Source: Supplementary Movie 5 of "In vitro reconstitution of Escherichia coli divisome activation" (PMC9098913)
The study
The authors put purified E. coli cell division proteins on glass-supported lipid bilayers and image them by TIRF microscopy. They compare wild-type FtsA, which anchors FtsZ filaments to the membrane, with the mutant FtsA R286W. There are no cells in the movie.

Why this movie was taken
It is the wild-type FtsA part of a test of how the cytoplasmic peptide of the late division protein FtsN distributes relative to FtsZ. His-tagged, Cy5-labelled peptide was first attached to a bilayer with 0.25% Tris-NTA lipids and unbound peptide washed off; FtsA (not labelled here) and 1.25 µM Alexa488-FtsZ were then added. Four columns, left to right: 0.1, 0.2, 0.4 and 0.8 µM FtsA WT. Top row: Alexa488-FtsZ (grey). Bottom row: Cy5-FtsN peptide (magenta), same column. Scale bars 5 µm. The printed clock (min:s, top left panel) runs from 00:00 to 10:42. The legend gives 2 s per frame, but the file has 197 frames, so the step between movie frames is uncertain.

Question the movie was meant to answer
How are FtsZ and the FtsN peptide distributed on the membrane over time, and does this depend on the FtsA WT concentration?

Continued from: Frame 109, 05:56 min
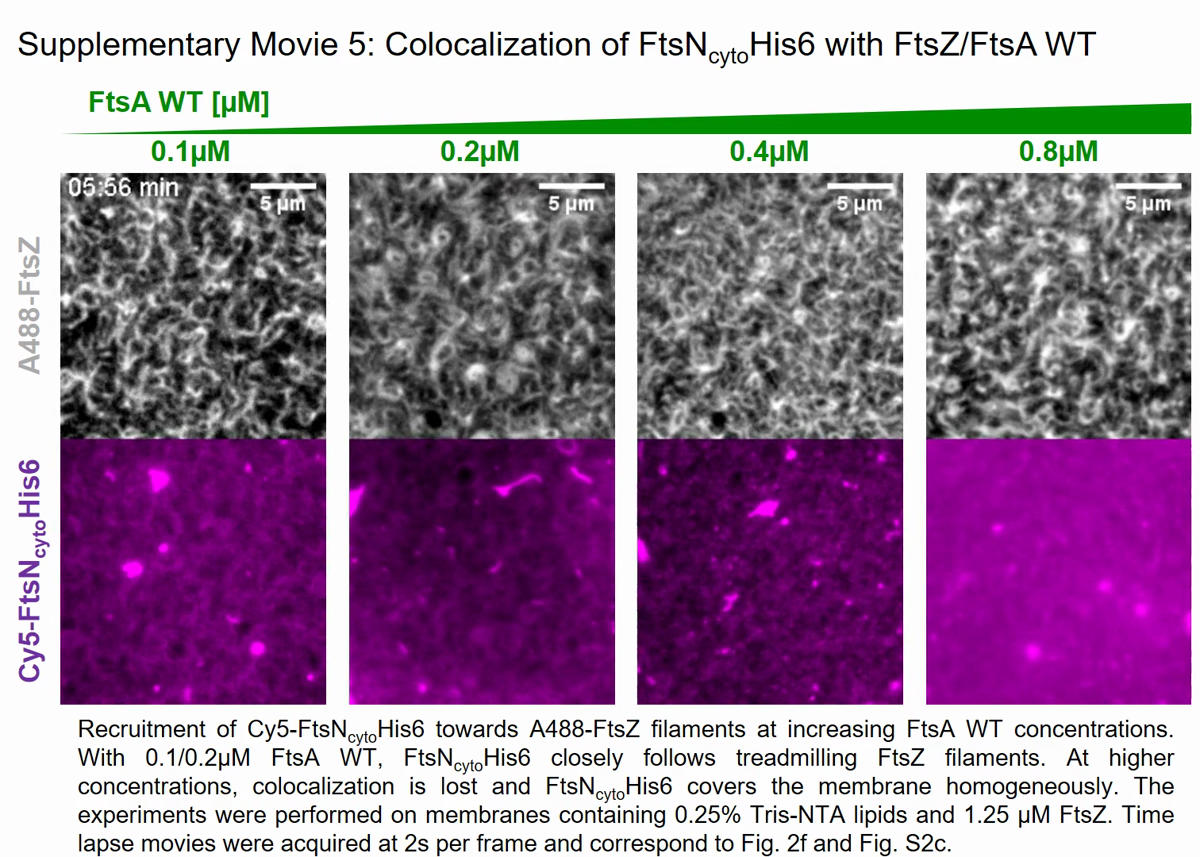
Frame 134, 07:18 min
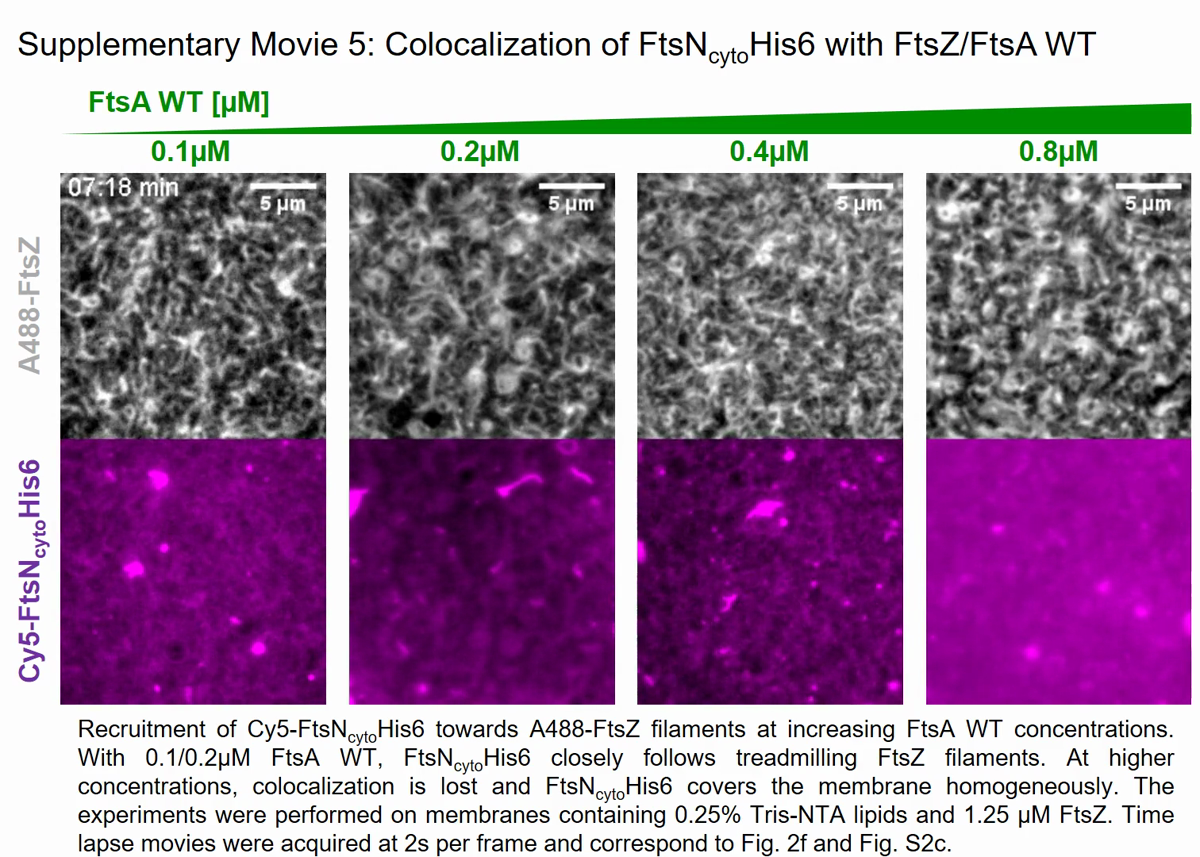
FtsZ at 0.1 µM FtsA is reorganising into a finer, more crowded mesh. The open arcs and gaps of 05:56 persist to about 06:36, then give way by 07:04-07:18 to thinner, closely spaced strands, with some bundles left. Because peptide aggregates stay equally sharp, defocus is an unlikely cause. Continued treadmilling probably redistributes polymer into the gaps, and the peptide moves with it, its pattern still matching FtsZ at about 0.72 when the channels are aligned.

At 0.2 µM, FtsZ visibly circulates in its compact rings. Intensity features travel around the dense disc present since about 05:00, and around a second ring beside it, in the same sense at roughly 20-30 nm/s, which is the motion expected of treadmilling on a closed path (34 nm/s for rings of a membrane-targeted FtsZ, PMC5979038). Beside the fixed dark optical spot, a second FtsZ-poor patch appears from about 06:52 and enlarges. The peptide dips there too, so FtsZ, and the FtsA sites with it, are probably lost locally.

FtsZ at 0.8 µM is much more static: most of its pattern at 05:56 is still present at 07:18, beneath peptide that varies by under two per cent. At 0.4 µM the peptide follows FtsZ at about 0.58.

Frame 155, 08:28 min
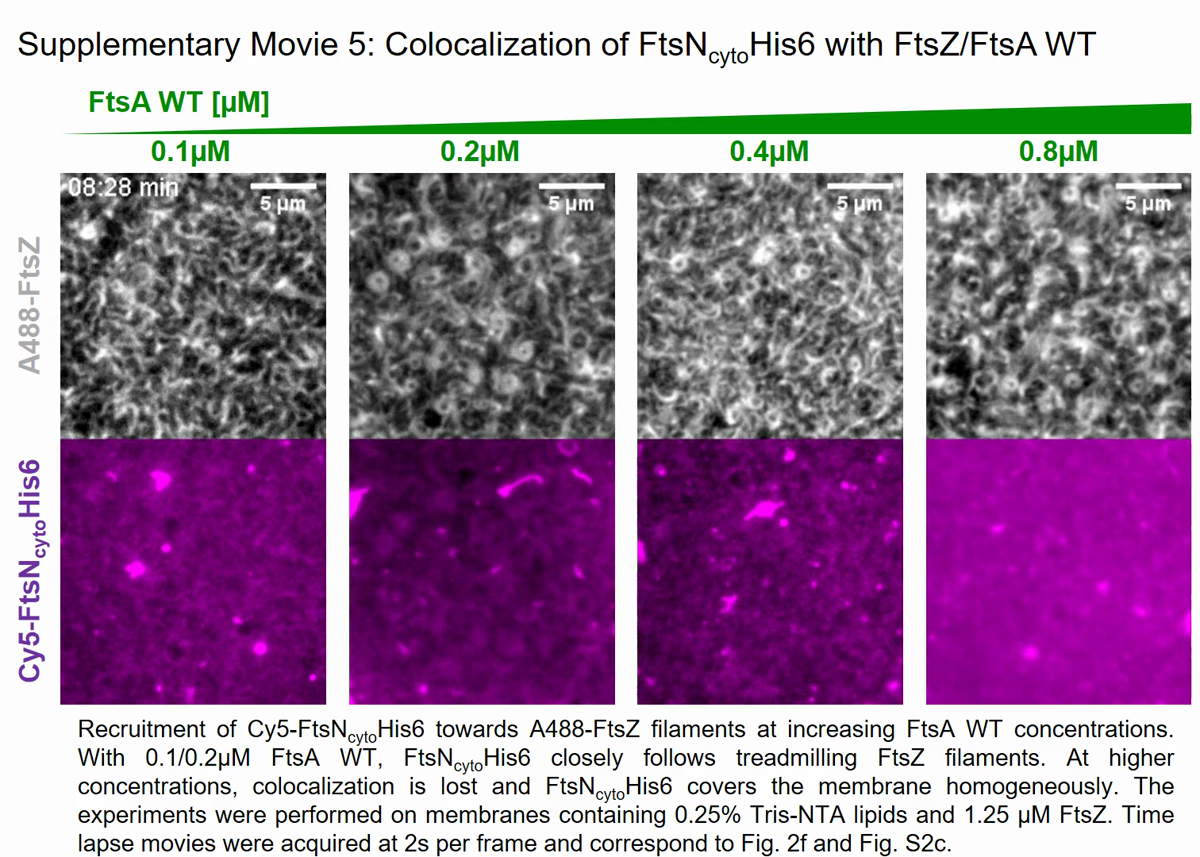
FtsZ at 0.1 µM FtsA continues to break its network into thinner, shorter, closely spaced strands, most clearly after 07:54, while the peptide aggregates stay equally sharp. Continued treadmilling with less bundling is a likely cause. A compact ring, distinct by 07:54, brightens and fills in by 08:28 as a gap opens beside it. The peptide brightens at the ring and dims in the gap over the same half minute, so peptide probably gathers and leaves with the local FtsZ and FtsA.

At 0.2 µM, FtsZ collects into several rings about 1-2 µm wide, and some persist from 07:54 to 08:28. In three of four rings followed, FtsZ features keep circulating in one common sense, so the rings stay in place while their filaments treadmill round them. The peptide is raised at these rings and matches the whole pattern at about 0.79. The second FtsZ-poor patch has largely filled in by about 07:40, with its peptide dip, so it was a brief local loss.

FtsZ at 0.8 µM changes little: more than four-fifths of its pattern correlation survives from 07:18 to 08:28, although some gaps darken. Slow exchange and nearly even peptide thus go together at this dose. At 0.4 µM the peptide follows FtsZ at about 0.56.

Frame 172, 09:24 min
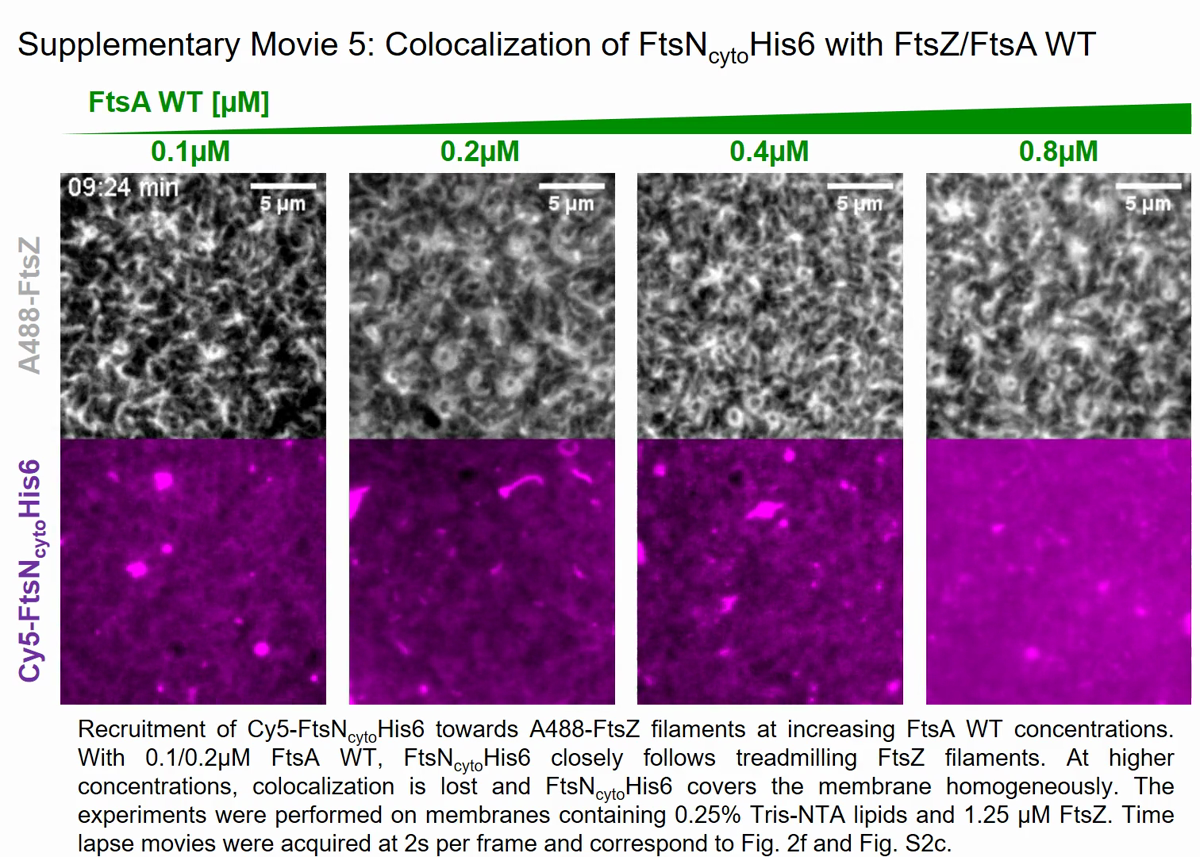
FtsZ keeps turning over its network, fastest at 0.1 µM FtsA, with rings opening and being replaced while overall coverage persists. At 0.1 µM the gap beside the compact ring largely fills by about 08:48. The ring shows an open centre at 08:54-09:04, then loses its outline by 09:14. Between 09:04 and 09:24 the fine mesh coarsens into brighter branched strands with wider gaps. Peptide aggregates stay sharp, so treadmilling with renewed bundling is likely, although display contrast may exaggerate the gaps. The earlier thinning was therefore not a lasting trend.

At 0.2 µM, two rings present at 08:28 fade as straighter strands fan out nearby, the dense disc present since about 05:00 opens at its centre, and a ring about 2 µm wide becomes distinct by 09:14-09:24, with features circulating in the same sense as in earlier rings. The peptide follows these changes, matching FtsZ at about 0.71 at 0.1 µM and 0.80 at 0.2 µM once the channels are aligned.

FtsZ at 0.4 µM shows more small loops. At 0.8 µM most of the pattern stays put, apart from an edge gap that refills. The peptide there varies by only about two per cent, though in step with FtsZ.

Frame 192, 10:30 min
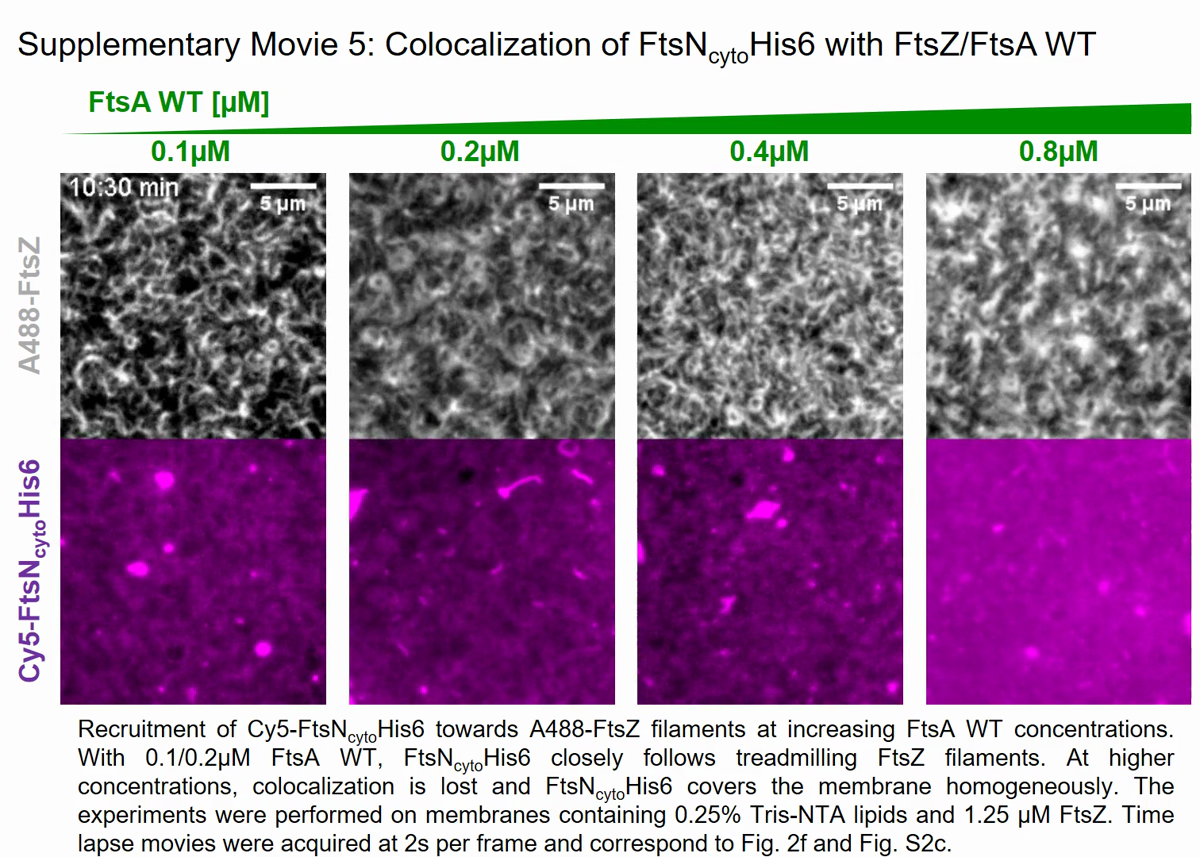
FtsZ is still dismantling and rebuilding its network ten minutes after the recording began, but at very different rates. At 0.1 µM FtsA almost none of the 09:24 pattern is left by 10:30: the compact ring that is clear at 09:34 loses its outline by 09:56, and thinner, longer curved strands and other small rings spread through the mesh. At 0.2 µM, the ring about 2 µm wide lasts to about 10:10 before its outline is lost, while rings elsewhere become distinct by 09:56 and one remains recognisable at 10:30. Treadmilling along closed paths probably sustains each ring until its filaments open or rejoin neighbours.

At 0.8 µM FtsZ is nearly static, with most of its pattern unchanged over the same minute. It has become coarser, its fine strands blurring into bright clusters while peptide spots stay sharp. Slower subunit exchange or lateral association of filaments could explain this, but FtsZ-channel focus is not excluded.

The peptide keeps following FtsZ, at about 0.7 at 0.1 µM and 0.8 at 0.2 µM with the channels aligned, and about 0.57 at both higher doses. At 0.8 µM this is a variation of only about two per cent on an otherwise even layer.

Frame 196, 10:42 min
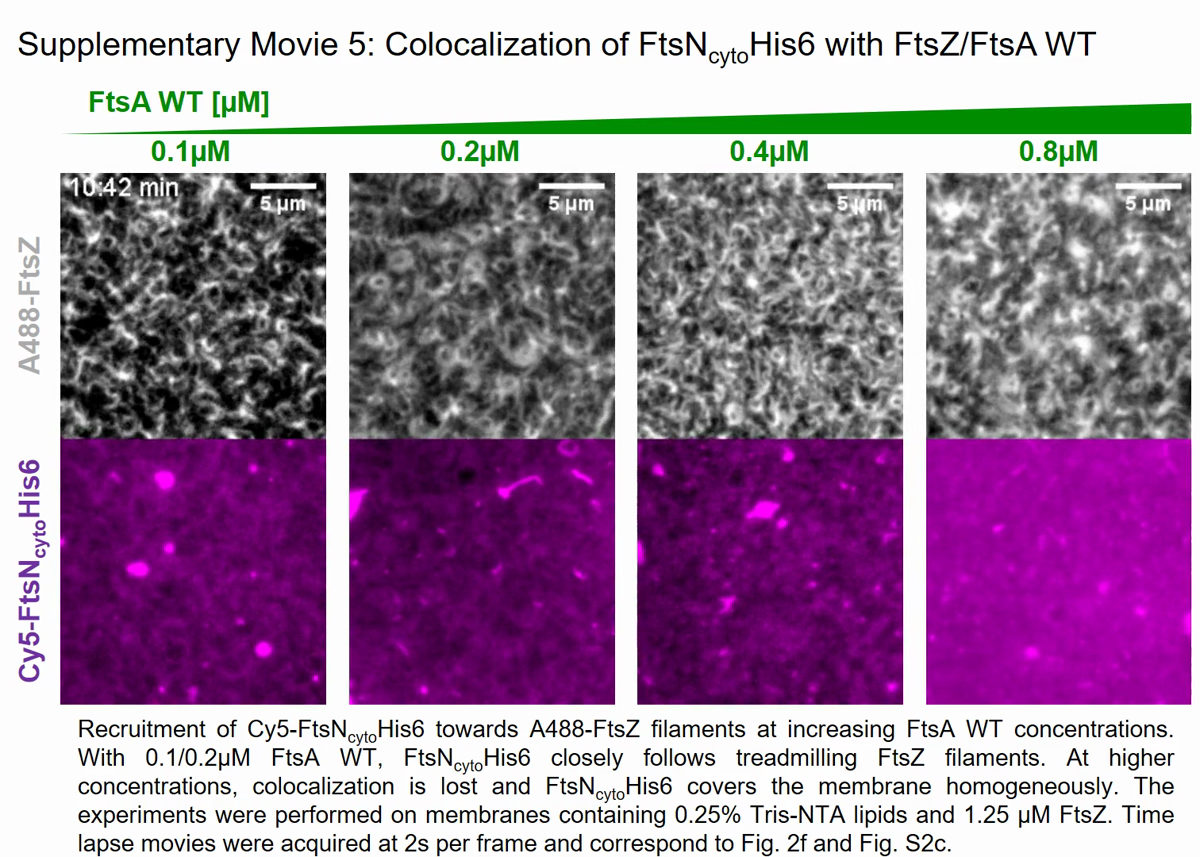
FtsZ is still exchanging arcs when the movie ends, and filaments turn over faster than closed rings. At 0.1 µM FtsA, an open arc about 2-3 µm wide, clear at 10:30-10:32, breaks up by about 10:40, and shorter curved strands and small loops with more gaps take over. Treadmilling probably drives this within seconds. At 0.2 µM, two rings about 1-2 µm wide keep their positions throughout, as expected if filaments circulate on closed paths. At 0.8 µM the network barely changes.

The peptide still mirrors FtsZ at the end: the aligned patterns match at about 0.67, 0.76, 0.52 and 0.62 from lowest to highest FtsA. What distinguishes 0.8 µM is depth, with FtsZ-linked variation of about two per cent of layer brightness against six to eight elsewhere, although separate display scaling makes these figures approximate. A likely reason is that abundant FtsA offers binding sites beyond filaments. This supports the caption's close following at 0.1 and 0.2 µM and its near-homogeneous layer at 0.8 µM, but at 0.4 µM peptide still follows FtsZ. Locating the sites needs labelled FtsA.

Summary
This cell-free divisome couples two membrane-bound layers through FtsA. FtsZ, held to the bilayer by FtsA, polymerises and treadmills (known from other work), while lipid-attached FtsN peptide can diffuse and bind FtsA. At 00:00 the peptide already covers the membrane and FtsZ is unassembled. FtsZ polymer becomes visible at 0.2 µM FtsA by 00:56, at 0.4 and 0.8 µM by about 01:02, and at 0.1 µM between 01:06 and 01:12. Focus changed during these steps, so the order does not measure assembly rate. FtsZ then remodels without losing overall coverage: short strands give way to arcs and loops by 02:34, and compact rings form from about 05:00, most clearly at 0.2 µM, where FtsZ circulates around them. Turnover differs between columns: half of the FtsZ pattern is replaced in 20-30 s at 0.1 µM, about 30-40 s at 0.4 µM and 50-70 s at 0.2 µM, but at 0.8 µM this slows from about a minute to over two and a half minutes. The peptide takes on the FtsZ pattern as soon as filaments are in focus at 0.1-0.4 µM, and only slowly and faintly at 0.8 µM.

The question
The movie largely answers this. FtsZ forms a network at all four FtsA concentrations. The two channels are displaced by about 0.4 µm (1.2 µm at 0.4 µM), which hides the match by eye; with that removed, peptide and FtsZ patterns correlate at about 0.7-0.75 at 0.1 µM, 0.75-0.8 at 0.2 µM and 0.55-0.6 at 0.4 µM from about 02:30 to the end, and follow FtsZ as it rearranges. At 0.8 µM the match rises from about 0.15 at 01:12 to 0.6, but the FtsZ-linked variation is only one to two per cent of layer brightness against six to nine elsewhere, so most peptide is evenly spread. This agrees with the caption at 0.1, 0.2 and broadly 0.8 µM; at 0.4 µM the movie still shows following. Display scaling differs between columns, and some optical crosstalk cannot be excluded, although the growing peptide response at 0.2 and 0.8 µM argues against a fixed leak. FtsA sites beyond filaments could explain the even layer at 0.8 µM, but FtsA is unlabelled.

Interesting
First, rings outlast neighbouring strands while FtsZ moves round them. At 0.2 µM one dense disc lasts from about 05:00 to at least 08:28, and features circulate in nearly all followed rings in one sense at roughly 20-30 nm/s, near the 34 nm/s of rings made by membrane-targeted FtsZ (PMC5979038). I am confident of the circulation, less so of its exact speed. Handedness cannot be stated because the optics may mirror the image. A GTPase-deficient FtsZ should stop it.

Second, FtsZ turnover slows strikingly at 0.8 µM during the movie. Dense, slowly exchanging FtsA might hold filaments in place, but 0.2 µM is slower than 0.4 µM, and FtsZ at 0.8 µM without the peptide does not slow in this way (Supplementary Movie 1). I am confident of the slowing, not of its cause. Repeats with and without peptide would test it.

Third, a peptide-rich spot at 0.2 µM extends a curved process several micrometres long, mostly after 02:08, which remains at 10:42 and carries about 1.5-fold more FtsZ than its surroundings. It is probably a lipid tubule drawn from excess membrane. A lipid dye, and omitting FtsZ or FtsA, would show whether it is membrane and whether these proteins cause it.

